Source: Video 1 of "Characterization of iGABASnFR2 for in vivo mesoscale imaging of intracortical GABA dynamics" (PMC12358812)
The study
The authors express the fluorescent extracellular GABA sensor iGABASnFR2 throughout the brain of C57BL/6 mice (virus injected behind the eye) and image the dorsal cortex of both hemispheres with a wide-field camera, in different brain states, with sensory stimuli and after a GABA uptake blocker.

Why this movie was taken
It belongs to a set of four, one per type of stimulus (whisker, hindlimb, forelimb, visual). Here a head-fixed mouse under 1% isoflurane has a whisker deflected by a single 300-ms pulse. Colour shows sensor signal, presumably corrected fluorescence change (ΔF/F), from black (-0.01) through blue, green and yellow to red (0.1). The matching figure averages 40 trials; the movie probably does too. View from above; arrows mark anterior (up) and lateral (right); the white circle is bregma. Scale bar 2 mm. Printed clock 0.00 to 7.97 s, about 25 ms per frame. The moment of the stimulus and the stimulated side are not stated for the movie.

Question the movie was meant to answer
Does extracellular GABA signal in the cortex change with whisker stimulation, and if so where, when and in which hemisphere?

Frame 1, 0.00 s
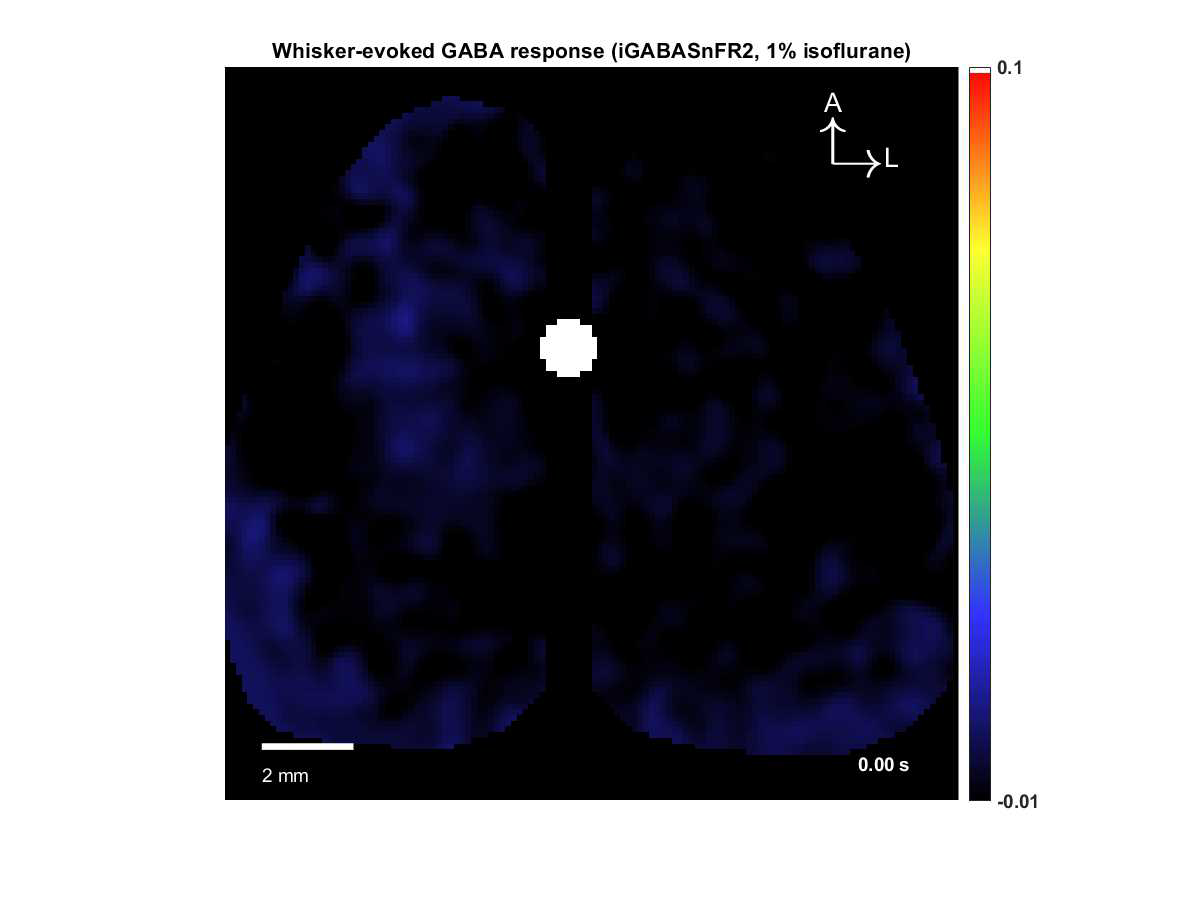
The cortex of both hemispheres is slightly below its baseline, with no focal GABA rise in the barrel area of either side. Sensor signal lies mostly 0.5-1% below zero, and over half of the cortex is at or near the scale floor; faint patches along the left medial cortex and the posterior margins probably reflect residual fluctuation or noise. Because the map presumably shows ΔF/F, this does not mean GABA is absent: a standing extracellular pool would be subtracted out.

That pool is set by release from inhibitory interneurons, such as parvalbumin and somatostatin cells, and removal by GAT transporters on neurons and astrocytes. iGABASnFR2 on cell surfaces brightens when it binds GABA, and wide-field imaging sums this signal mainly from the upper layers, so single synapses are not resolved.

In the known whisker pathway, follicle afferents drive the trigeminal brainstem nuclei, whose axons cross to the thalamus and excite the opposite barrel cortex. Thalamic input recruits both pyramidal cells and fast-spiking interneurons, so inhibition follows excitation within milliseconds. Callosal fibres can carry activity to the other hemisphere. Isoflurane enhances GABA-A receptors and alters ongoing cortical activity, so any response belongs to an anaesthetised circuit.

The deflection will test whether GABA rises locally, on one side or both, and how quickly it clears.

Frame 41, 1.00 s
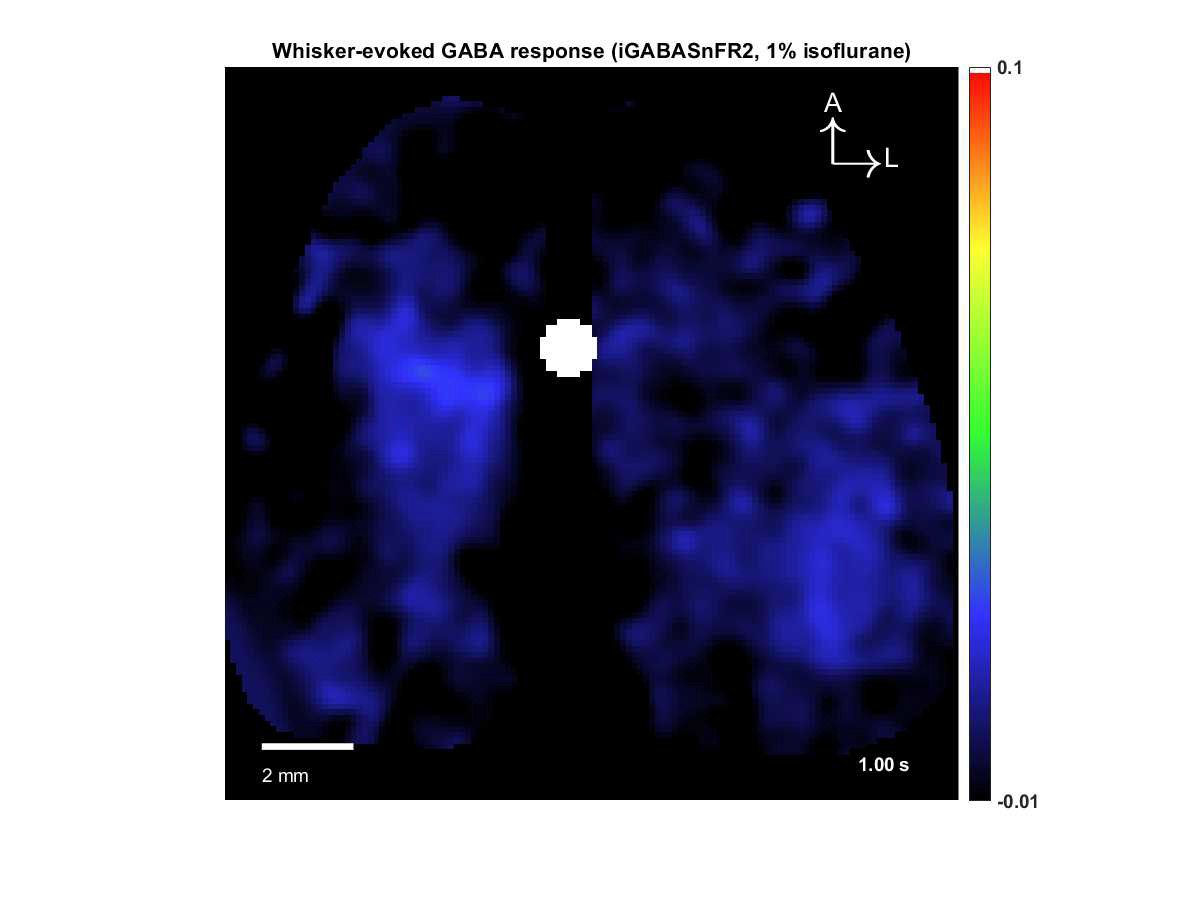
Extracellular GABA signal fluctuates broadly across both hemispheres before any stimulus mark has appeared, so this is ongoing activity rather than a whisker response. A weak rise comes first in the left medial cortex, at the limb somatosensory areas mapped by the companion limb recordings, peaks near 0.35 s and has largely faded by 0.50 s. A larger one then builds on both sides of the midline and peaks near 0.82 s, at roughly 3% in the left hindlimb area but under 2% at its mirror site. It falls back by 1.00 s, when a weaker patch occupies the right posterolateral cortex, apparently behind the barrel field.

This breadth, bilateral timing and recurrence are typical of slow-wave activity, which under light anaesthesia links the hemispheres through the callosum and often resembles sensory maps (PMC5174115). Interneurons firing in such bouts could release GABA, with diffusion and GAT uptake then lowering it. That is a guess: averaging should weaken events not locked to the stimulus, and residual blood-volume or breathing signals could contribute.

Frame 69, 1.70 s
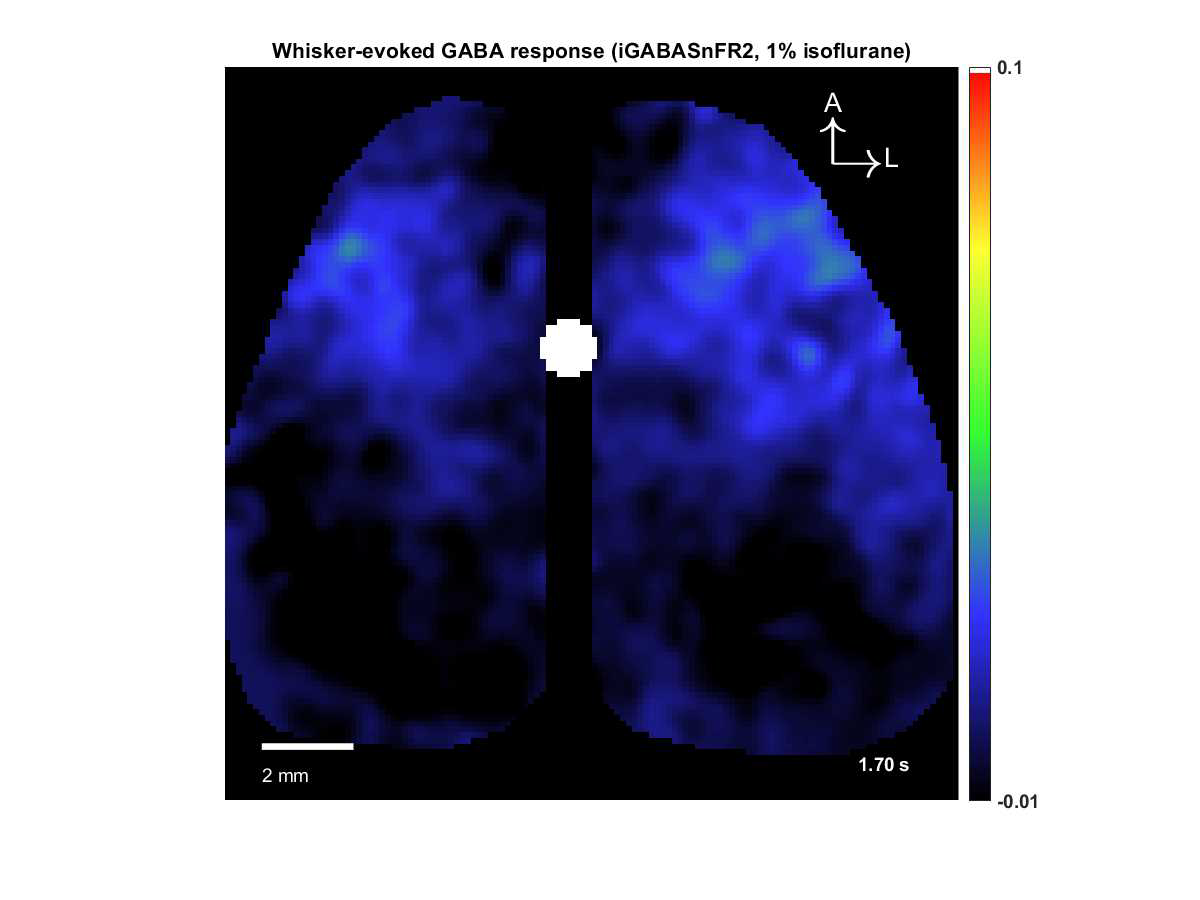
The cortex produces its largest GABA signal so far, a brief bilateral rise stronger on the right. After dipping at 1.13 s, signal grows to about 4-5% at 1.48 s in a band from limb cortex beside bregma back toward the barrel field. A smaller left patch, about 4%, rises with it, while posteromedial cortex stays low. By 1.57 s most has gone; at 1.70 s a weaker rise, about 3%, occupies anterolateral cortex on both sides.

Interneurons recruited together could release this GABA, with diffusion and GAT uptake helping to clear it; the fall within about 0.1 s is close to the sensor's own limit, since its decay time constant after one action potential in cultured neurons is about 73 ms (PMC12999171). The right maximum coincides with the forelimb area of the companion forelimb recording, not with the barrel field. No stimulus mark has appeared, so a spontaneous bout in limb cortex is likeliest, with residual haemodynamic signal an alternative.

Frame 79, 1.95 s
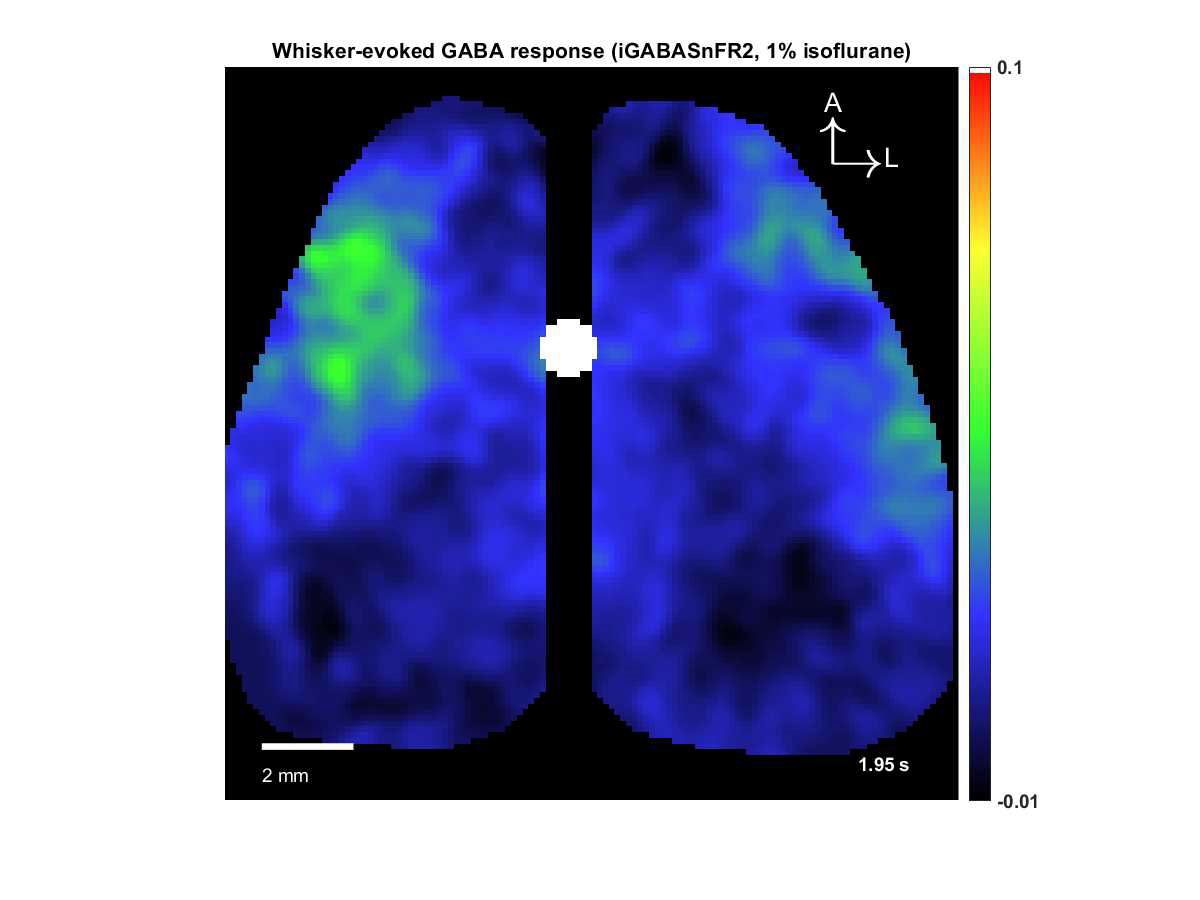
The left anterolateral cortex produces a sharp, focal rise in extracellular GABA. Signal first ebbs across both hemispheres until about 1.82 s, with posteromedial cortex near or below baseline, while a weak focus persists on the left. That focus then intensifies in place to roughly 5% by 1.95 s, most of the climb coming within about 0.1 s. The right side rises too, to about 3-4%, in anterolateral cortex and in a lateral patch behind bregma near the expected barrel or secondary somatosensory cortex, as the rest of the cortex lifts modestly.

Such speed fits many interneurons firing together and releasing GABA faster than GATs and diffusion remove it. The focus lies level with or ahead of bregma, better matching anterolateral sensorimotor cortex than the barrel field. No stimulus mark has appeared, and the stronger side has switched from right to left within half a second, so a spontaneous bilateral bout whose leading site varies explains it better than sensory input from one side.

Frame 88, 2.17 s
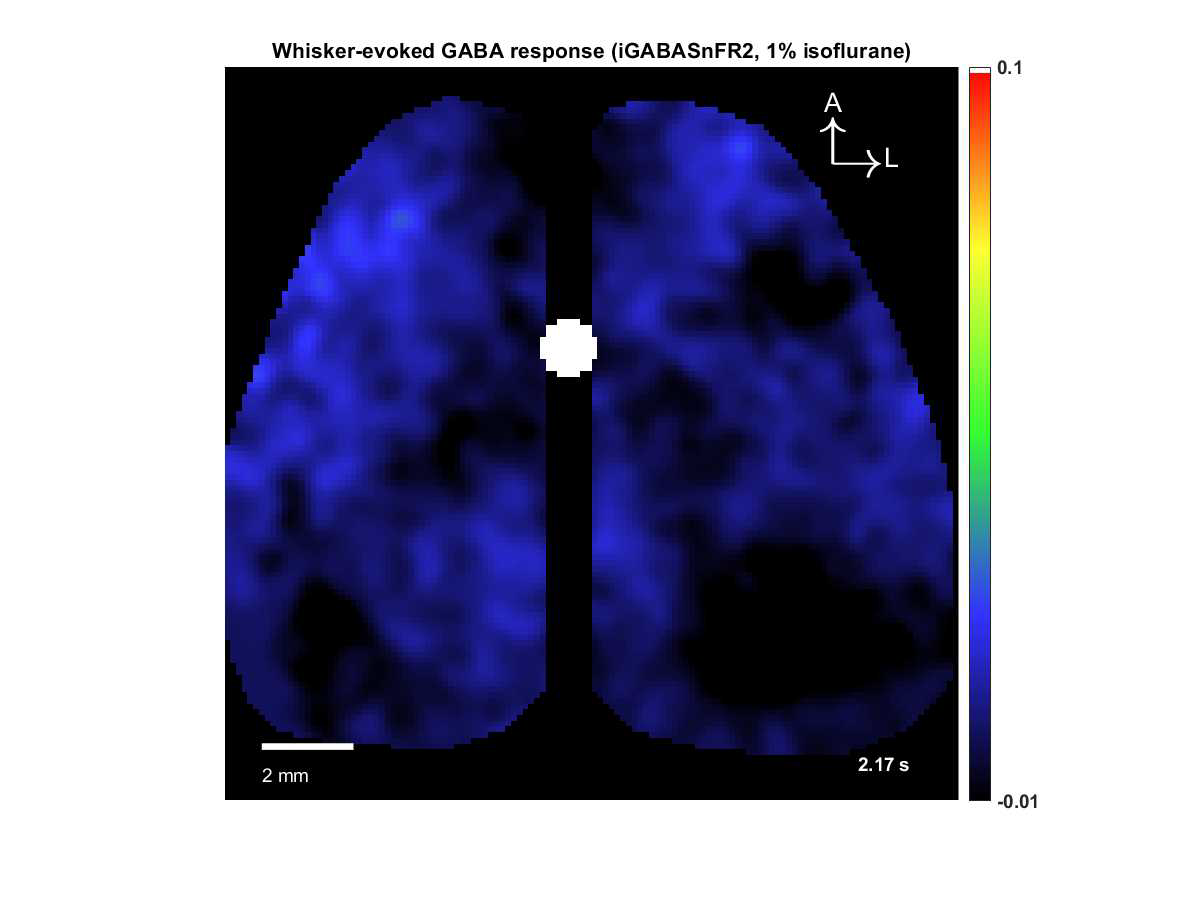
The cortex clears the GABA burst. The left anterolateral focus fades in place from about 5% to 3% within roughly 0.1 s and to about 1.5% by 2.17 s, its anterior part lasting longest. The right lateral patch is nearly gone by 2.02 s. The focus does not spread outward as it weakens, so release has probably dropped, with local GAT uptake and dilution into surrounding tissue removing GABA; the sensor's unbinding sets how fast this can appear.

A second, wider fall follows. Between 2.10 and 2.17 s both hemispheres sink together from about 1-2% toward zero, and right posterior cortex, roughly the visual area, and a right anterolateral patch drop below baseline. Interneurons may have fallen silent together, as in a down state under isoflurane, lowering even the standing pool. A blood-volume response is usually slower than this, but a breathing-linked optical change could fall as synchronously. The focal burst was thus a transient riding on bilateral fluctuation, without a barrel-field response.

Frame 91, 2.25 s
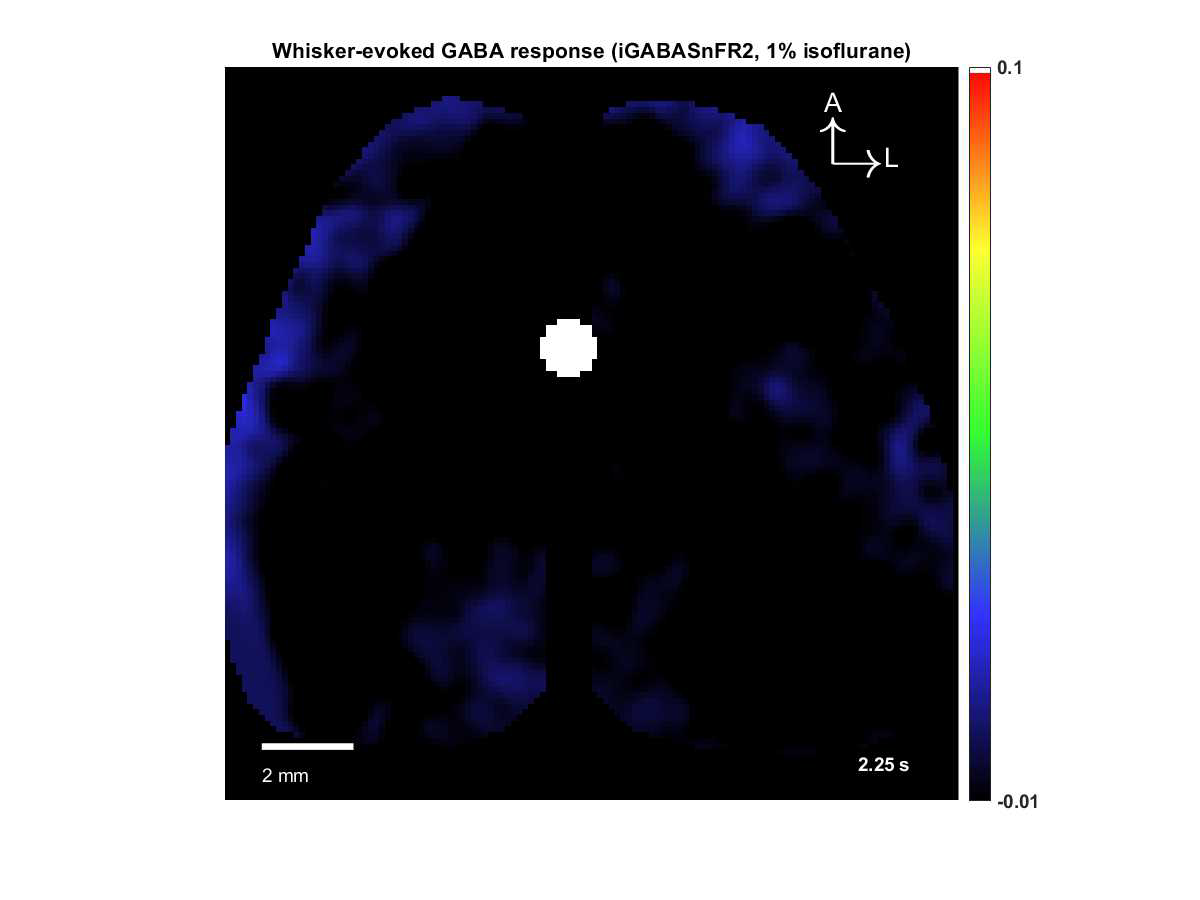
The cortex continues its bilateral fall in GABA signal, and most of both hemispheres now lies at or below -1%, the floor of the scale, so the true depth is hidden. The low regions already present beside and behind bregma, in right posterior cortex and at a right anterolateral site enlarge and merge, mostly by 2.23 s; little changes after that. Weak signal survives along the lateral margins, in anterolateral cortex on both sides, in posteromedial cortex and in a small right patch behind bregma.

Most survivors were among the stronger areas before, so a similar drop of at least 1-2% probably affected the whole cortex rather than a wave crossing it. A shared pause in interneuron firing, with GATs still removing GABA, could do this. A breathing-linked or other global optical signal could too, but the heartbeat is unlikely, because the movie carries almost no fluctuation faster than about 8 per second and has probably been smoothed in time. The right patch lies near the barrel field, yet it fades too, so it is a remnant rather than a whisker response.

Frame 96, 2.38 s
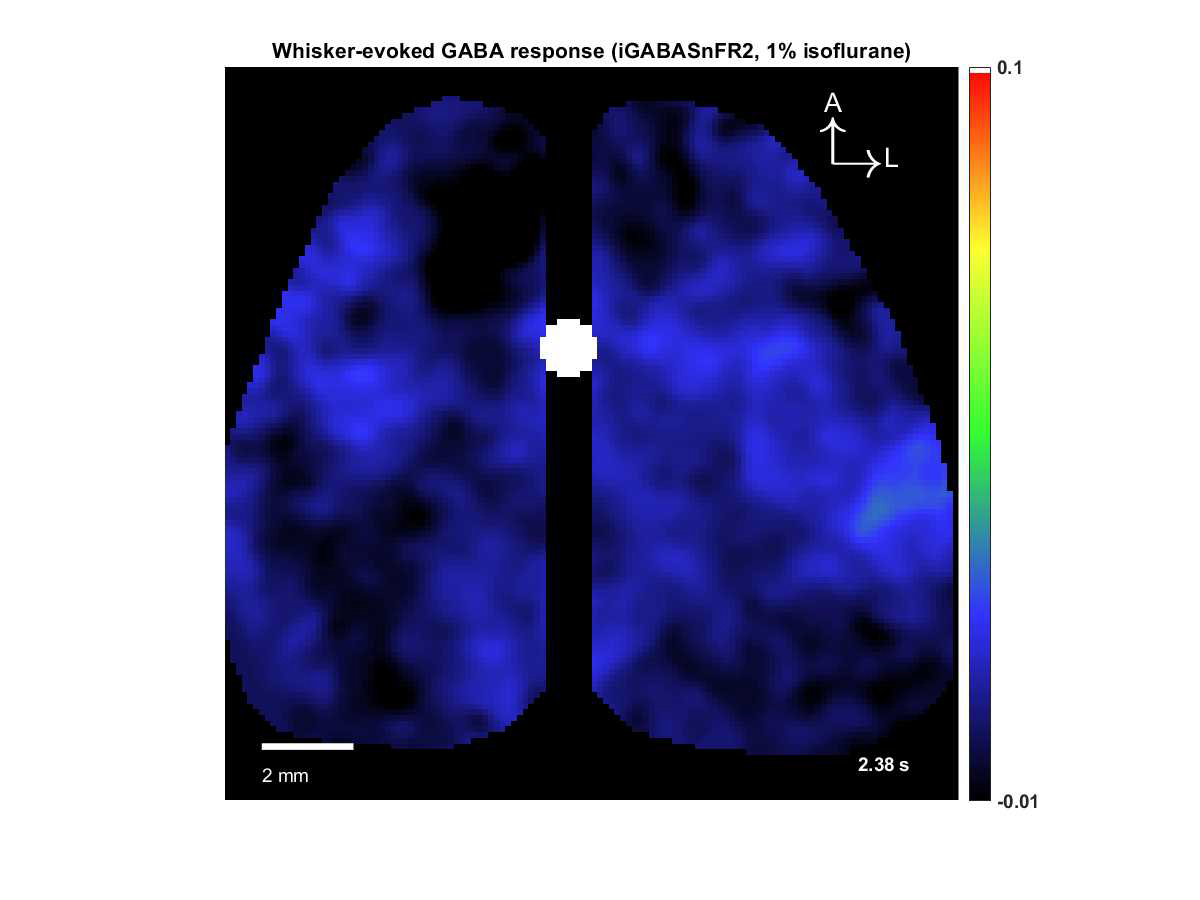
The cortex recovers its GABA signal, and the right hemisphere leads. Little changes until 2.27 s. From 2.30 s signal returns in right lateral cortex and the patch behind bregma, then fills most of that hemisphere, while left anteromedial cortex stays at or below the scale floor. By 2.38 s most areas lie near 0-1.5%, and a right posterolateral focus reaches roughly 2.5%.

This focus strengthens in place where weak signal had survived, near the expected lateral barrel field, though its marginal position may suit secondary somatosensory or auditory cortex better. With no stimulus marked yet, it is ongoing activity at a site within reach of whisker input rather than a response to it. The surrounding cortex also gained about 2% or more from a hidden floor, so the focus's own gain may be only slightly larger.

The left lateral margin barely changes, so recovery is less uniform than a purely global optical artefact predicts. Interneurons resuming firing unevenly after a down state could explain this, as could regional blood-volume signal.

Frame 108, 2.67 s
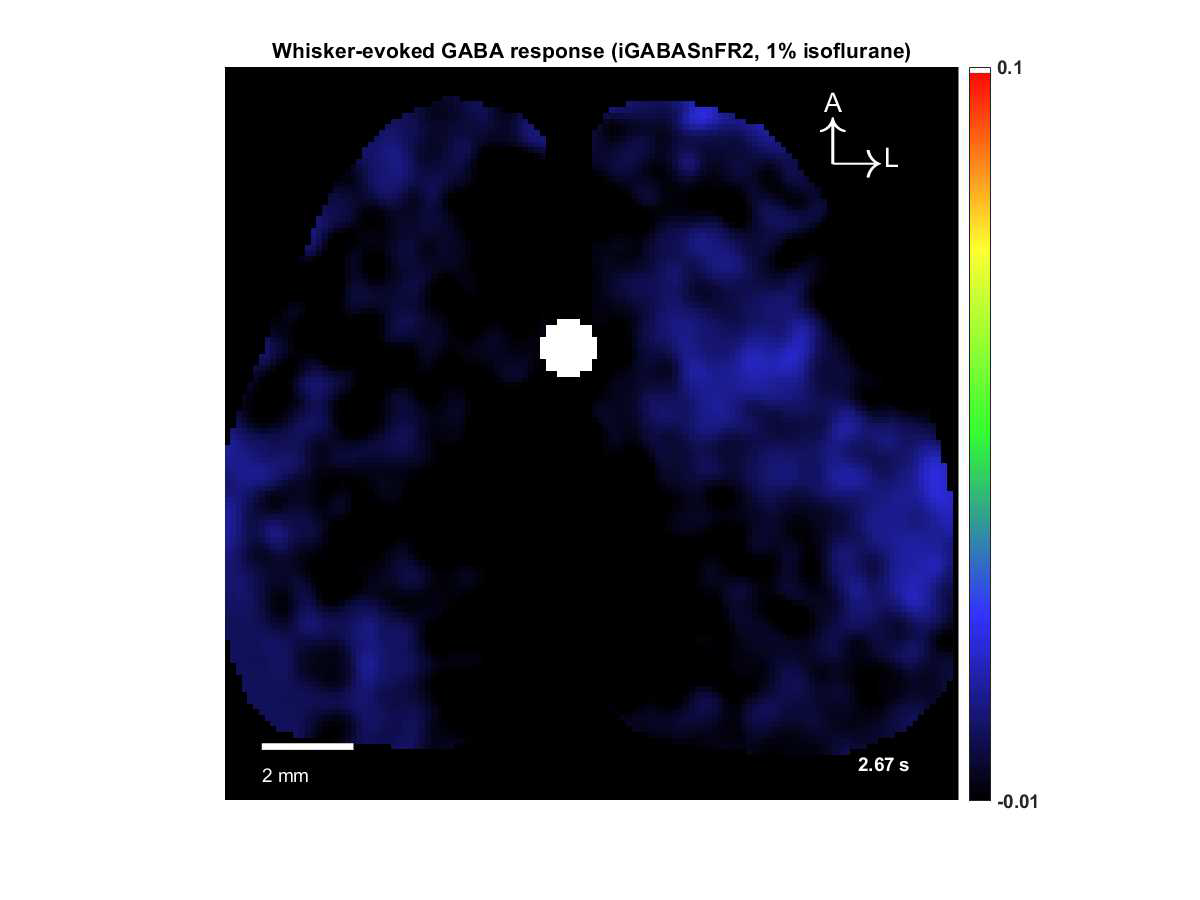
The cortex completes one more bilateral GABA rise and then loses it, midline first. The left hemisphere catches up by 2.42 s, so the right lead lasted only about 0.05 s. The right lateral focus peaks then at roughly 3%, alongside weaker foci beside or just behind bregma on both sides. It shrinks in place and merges into its surroundings by 2.58 s, with no outward spread. Its brevity would suit interneuron release followed by GAT uptake, but its simultaneous rise with distant areas weakens it as a whisker response.

Posteromedial cortex, probably retrosplenial, stays raised until about 2.52 s, then drops to the scale floor by 2.63-2.67 s. Signal of around 0-1% survives in right cortex from beside bregma to the lateral margin, and in left posterolateral cortex. Medial interneurons may have paused together, but the low zone straddles the midline, where large veins run, so a blood-volume signal is at least as likely. The right-sided remnant lies partly over barrel cortex but is falling, not newly evoked.

